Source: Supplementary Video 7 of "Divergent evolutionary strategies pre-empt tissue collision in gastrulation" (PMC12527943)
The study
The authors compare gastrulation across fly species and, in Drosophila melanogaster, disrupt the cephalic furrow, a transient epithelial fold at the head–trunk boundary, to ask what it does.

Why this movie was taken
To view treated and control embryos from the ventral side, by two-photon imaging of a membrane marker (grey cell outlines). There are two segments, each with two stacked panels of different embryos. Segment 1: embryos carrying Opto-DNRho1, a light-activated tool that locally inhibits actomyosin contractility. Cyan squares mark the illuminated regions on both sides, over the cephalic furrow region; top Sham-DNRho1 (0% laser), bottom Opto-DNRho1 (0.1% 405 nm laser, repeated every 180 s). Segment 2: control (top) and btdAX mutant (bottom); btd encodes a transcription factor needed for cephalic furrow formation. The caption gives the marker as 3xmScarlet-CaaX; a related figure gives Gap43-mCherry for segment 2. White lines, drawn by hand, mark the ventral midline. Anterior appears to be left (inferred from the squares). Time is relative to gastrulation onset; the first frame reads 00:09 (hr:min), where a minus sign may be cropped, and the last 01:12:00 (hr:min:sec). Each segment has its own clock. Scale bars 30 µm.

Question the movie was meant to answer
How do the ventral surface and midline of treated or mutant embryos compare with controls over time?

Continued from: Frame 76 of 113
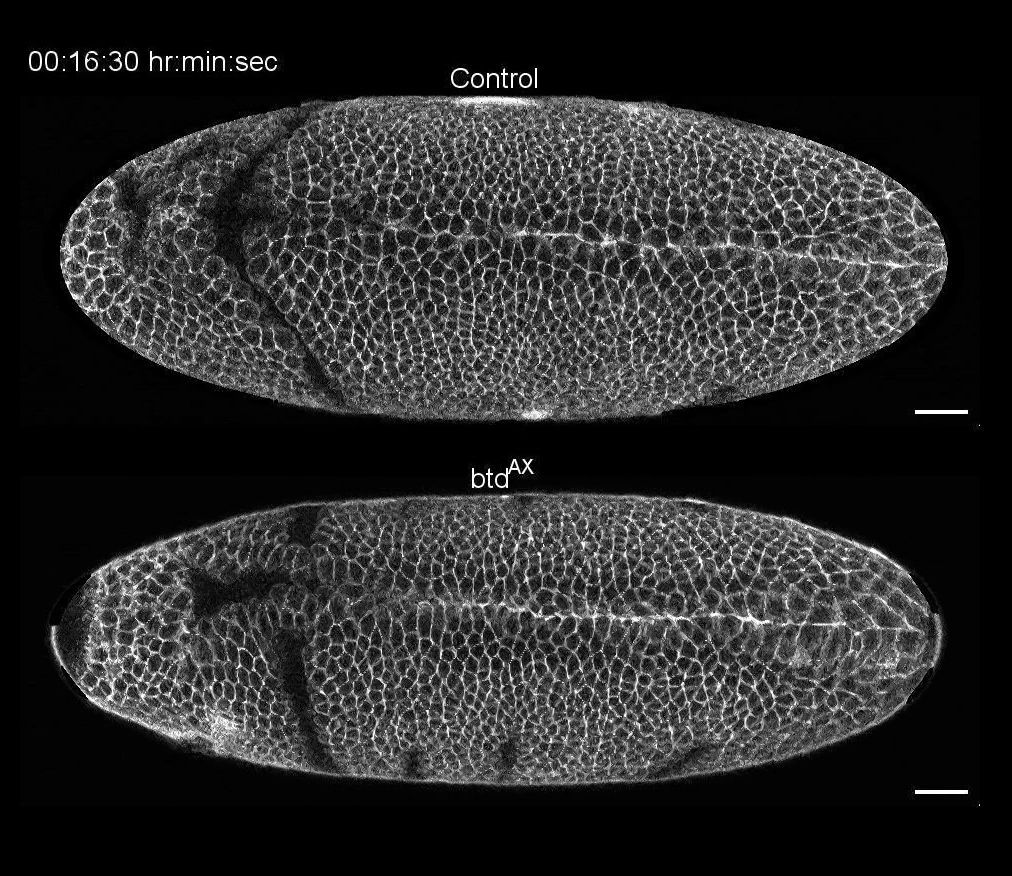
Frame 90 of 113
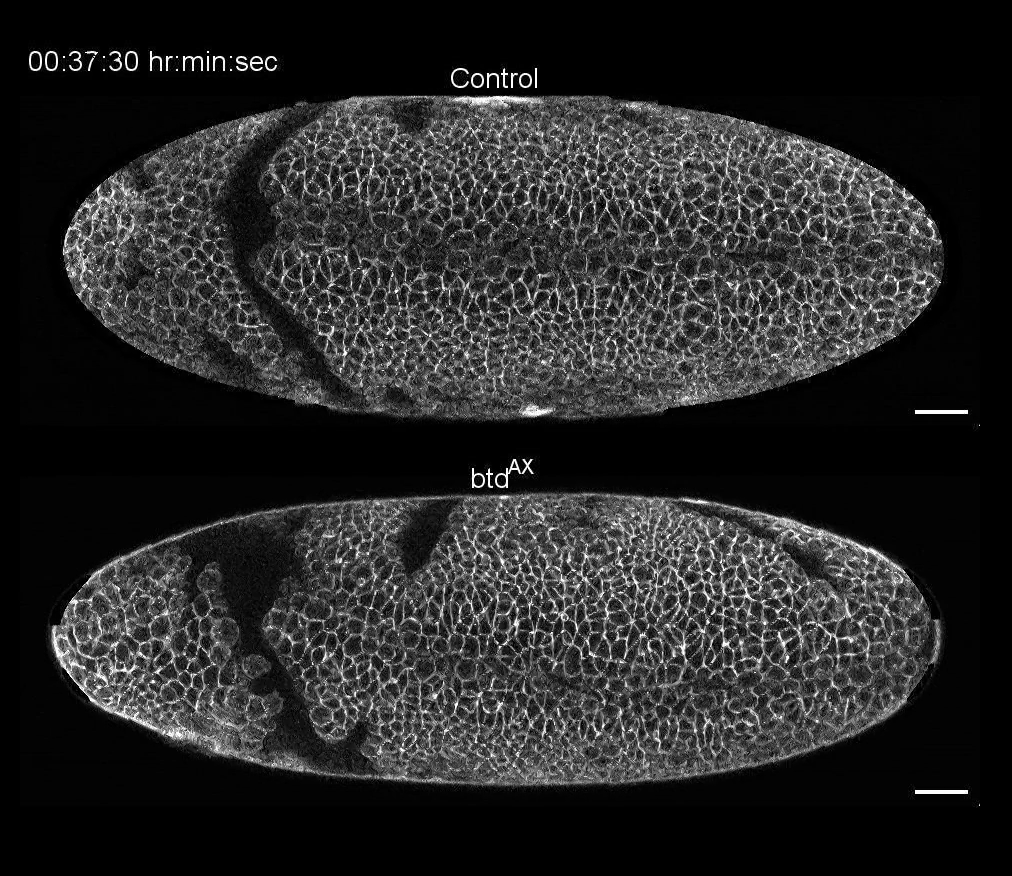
The btd mutant's head–trunk gap becomes a broad pit, while the control keeps a narrow, continuous cephalic furrow. Between 19.5 and 24 min, the mutant tissue separating its anterior opening from one flank gap sinks out of view, merging them into a pit that joins the opposite gap across the midline. Rounded mutant head cells later bulge into it, consistent with division there adding pressure.

Separate trunk folds deepen on that first flank, near the head and later posteriorly, while most early dents on the opposite flank flatten and the foremost joins the gap. These are probably the normal dorsal folds rather than extra buckles: in this study's lateral views, controls form one just behind the cephalic furrow and another sweeping obliquely toward the rear at the same times, and this control shows small notches at its flank edges. Their growing exposure on one side fits the mutant's trunk turning that flank into view.

In both embryos, large round midline cells replace the bright seam by about 27–30 min, probably mesectoderm entering mitosis, so the mutant is not grossly delayed.

The control's midline stays nearly straight; the mutant's becomes oblique, its trunk portion shifting toward the opposite flank. That may be early twisting of the trunk, but rolling of the whole embryo is not excluded.

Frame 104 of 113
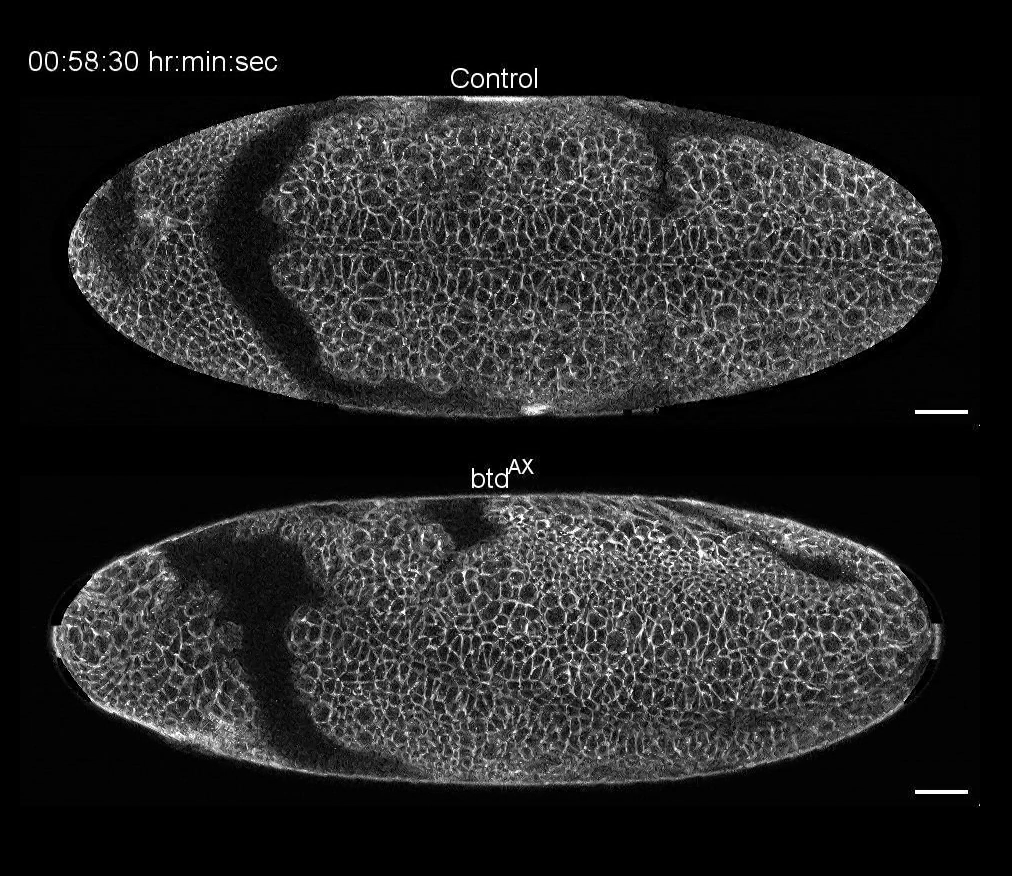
The btd mutant's midline now bends while the control's stays straight. In both embryos the rounded midline cells give way by about 45–48 min to a narrow strip of thin cells, probably mesectoderm daughters, so delay is unlikely to explain the difference. The mutant's strip begins near the centre behind the gap, bows toward one flank and returns toward the posterior pole. Rolling alone should turn head and trunk together, but the strip's front has moved much less than its rear, so the trunk has probably twisted relative to the head, though part of the shift may still be a roll. The bend is milder than the Opto embryo's.

The flank the midline moves away from comes further into view. Its oblique posterior fold persists among small, crowded cells, with thin, stretched cells beyond it by about 57 min, perhaps amnioserosa, while the fold ahead shrinks as cells bulge into it. Their appearance on one side only fits the turned trunk.

Ectoderm on both sides of the control's midline fills with large, round cells, probably a mitotic wave. Its cephalic furrow widens, and clefts appear on both trunk flanks by 55.5 min. In the mutant, rounded cells lie unevenly. The control's crowded anterior tip sinks inward, possibly the stomodeum.

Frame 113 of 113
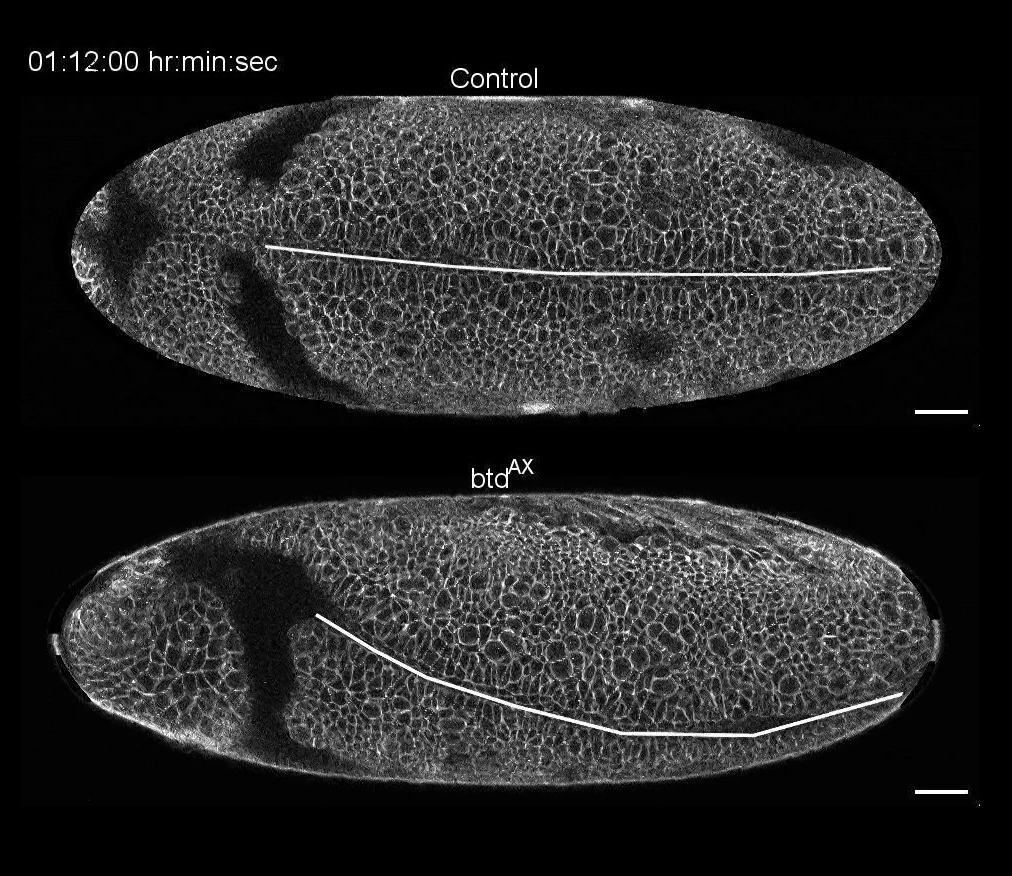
The control now unfolds its cephalic furrow, as expected for a transient fold that returns its tissue to the surface. Between 63 and 66 min, small cells begin rejoining head and trunk at the ventral midline, and by 72 min they bridge it fully, leaving a remnant groove on each flank; the trunk clefts flatten. The anterior pit widens into a transverse opening, strengthening the stomodeum reading.

The mutant's gap still crosses the midline, but the folds on its trunk flank largely flatten by 72 min. The bend outlasts them, so tissue flow or cell rearrangement may have fixed the distortion in place.

The traces give a time-matched comparison: the mutant midline bows four to five times farther from a straight line than the control's. Corrected for the round cross-section, the mutant's line started about 18° to one side all along; its front has turned by only about 15°, its rear trunk by about 60°. A rigid roll would turn both equally, so much of the bend is a real twist, while the control's line stays within about 10° of centre.

Two different ways of disrupting the furrow thus accompany bending, consistent with the furrow normally absorbing compression. Single embryos, hand-drawn lines and btd's wider head-patterning role limit the causal claim.

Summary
The early fly embryo is a closed epithelium in which mesoderm infolding, germ-band extension and head mitoses compete for space. The cephalic furrow probably relieves this conflict by temporarily storing head–trunk tissue.

In segment 1, the mesoderm of both embryos constricted and sank inward between −9 and about +12 min. At 6–12 min only the sham's flank cells converged on a line between the squares, probably its cephalic furrow. By 39–54 min the sham had a thin, smooth midline strip, and at 87–93 min it opened a probable stomodeum. Opto-DNRho1 ran perhaps 15 min late. Its midline was still nearly straight at 48 min, began to bow by about 75 min, was clearly bent by 87–99 min, and stayed so until it was traced at 147–153 min.

In segment 2, the control's cephalic furrow was present on one flank by −1.5 min, reached the midline by about 9 min, and began unfolding ventrally at 63–66 min. The btd mutant closed its ventral furrow normally but had no early groove. Head–trunk slits opened at about 9 min on one flank and 12 min on the other, and joined across the midline by 24 min. Its midline became oblique by about 30 min, then bowed. Its other trunk folds resemble ones that controls form on their sides.

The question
The movie answers this partly. Disrupted embryos bend their midline more than controls. Frame 113 is the strongest evidence: at the same time, the mutant midline bows four to five times farther from a straight line than the control's, and its rear has turned about 60° but its front only about 15°, so rolling alone cannot explain it. Frame 76 shows both midlines nearly straight beforehand. Opto agrees: at 93–99 min, when the sham was traced, its visible strip (frame 44 shows both embryos at 111 min) already bowed roughly three to six times farther. One embryo per condition, hand-drawn lines, a closed-lipped sham furrow that is hard to see, and Opto's delay prevent a firm causal conclusion.

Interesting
1. The mutant's head–trunk gap still crosses the midline at 72 min, after the control's furrow has closed over there. In other work, btd ectopic folds are shallower and unfold faster than the cephalic furrow [PMC12527948], so this persistence is unexpected; merging with the anterior opening may hold the gap open. Moderately sure it persists, unsure why; compare cross-sections at the ventral midline in several mutants.

2. Both bent midlines look like a twist of trunk against head that arises during germ-band extension, not during mesoderm infolding. Perhaps the extending germ band slides to one side when head and trunk push on each other. Moderate confidence from two embryos; track cells in whole-embryo light-sheet movies, and block germ-band extension or head mitoses in furrow mutants.

3. Midline cells round up at about 27–30 min in both control and mutant, then form a thin strip by 45–48 min. These are probably mesectoderm cells dividing and aligning, independently of the furrow. In Opto the same sequence came later than in its sham. Fairly sure of the sequence, less of identity; test with a single-minded reporter and a histone marker.

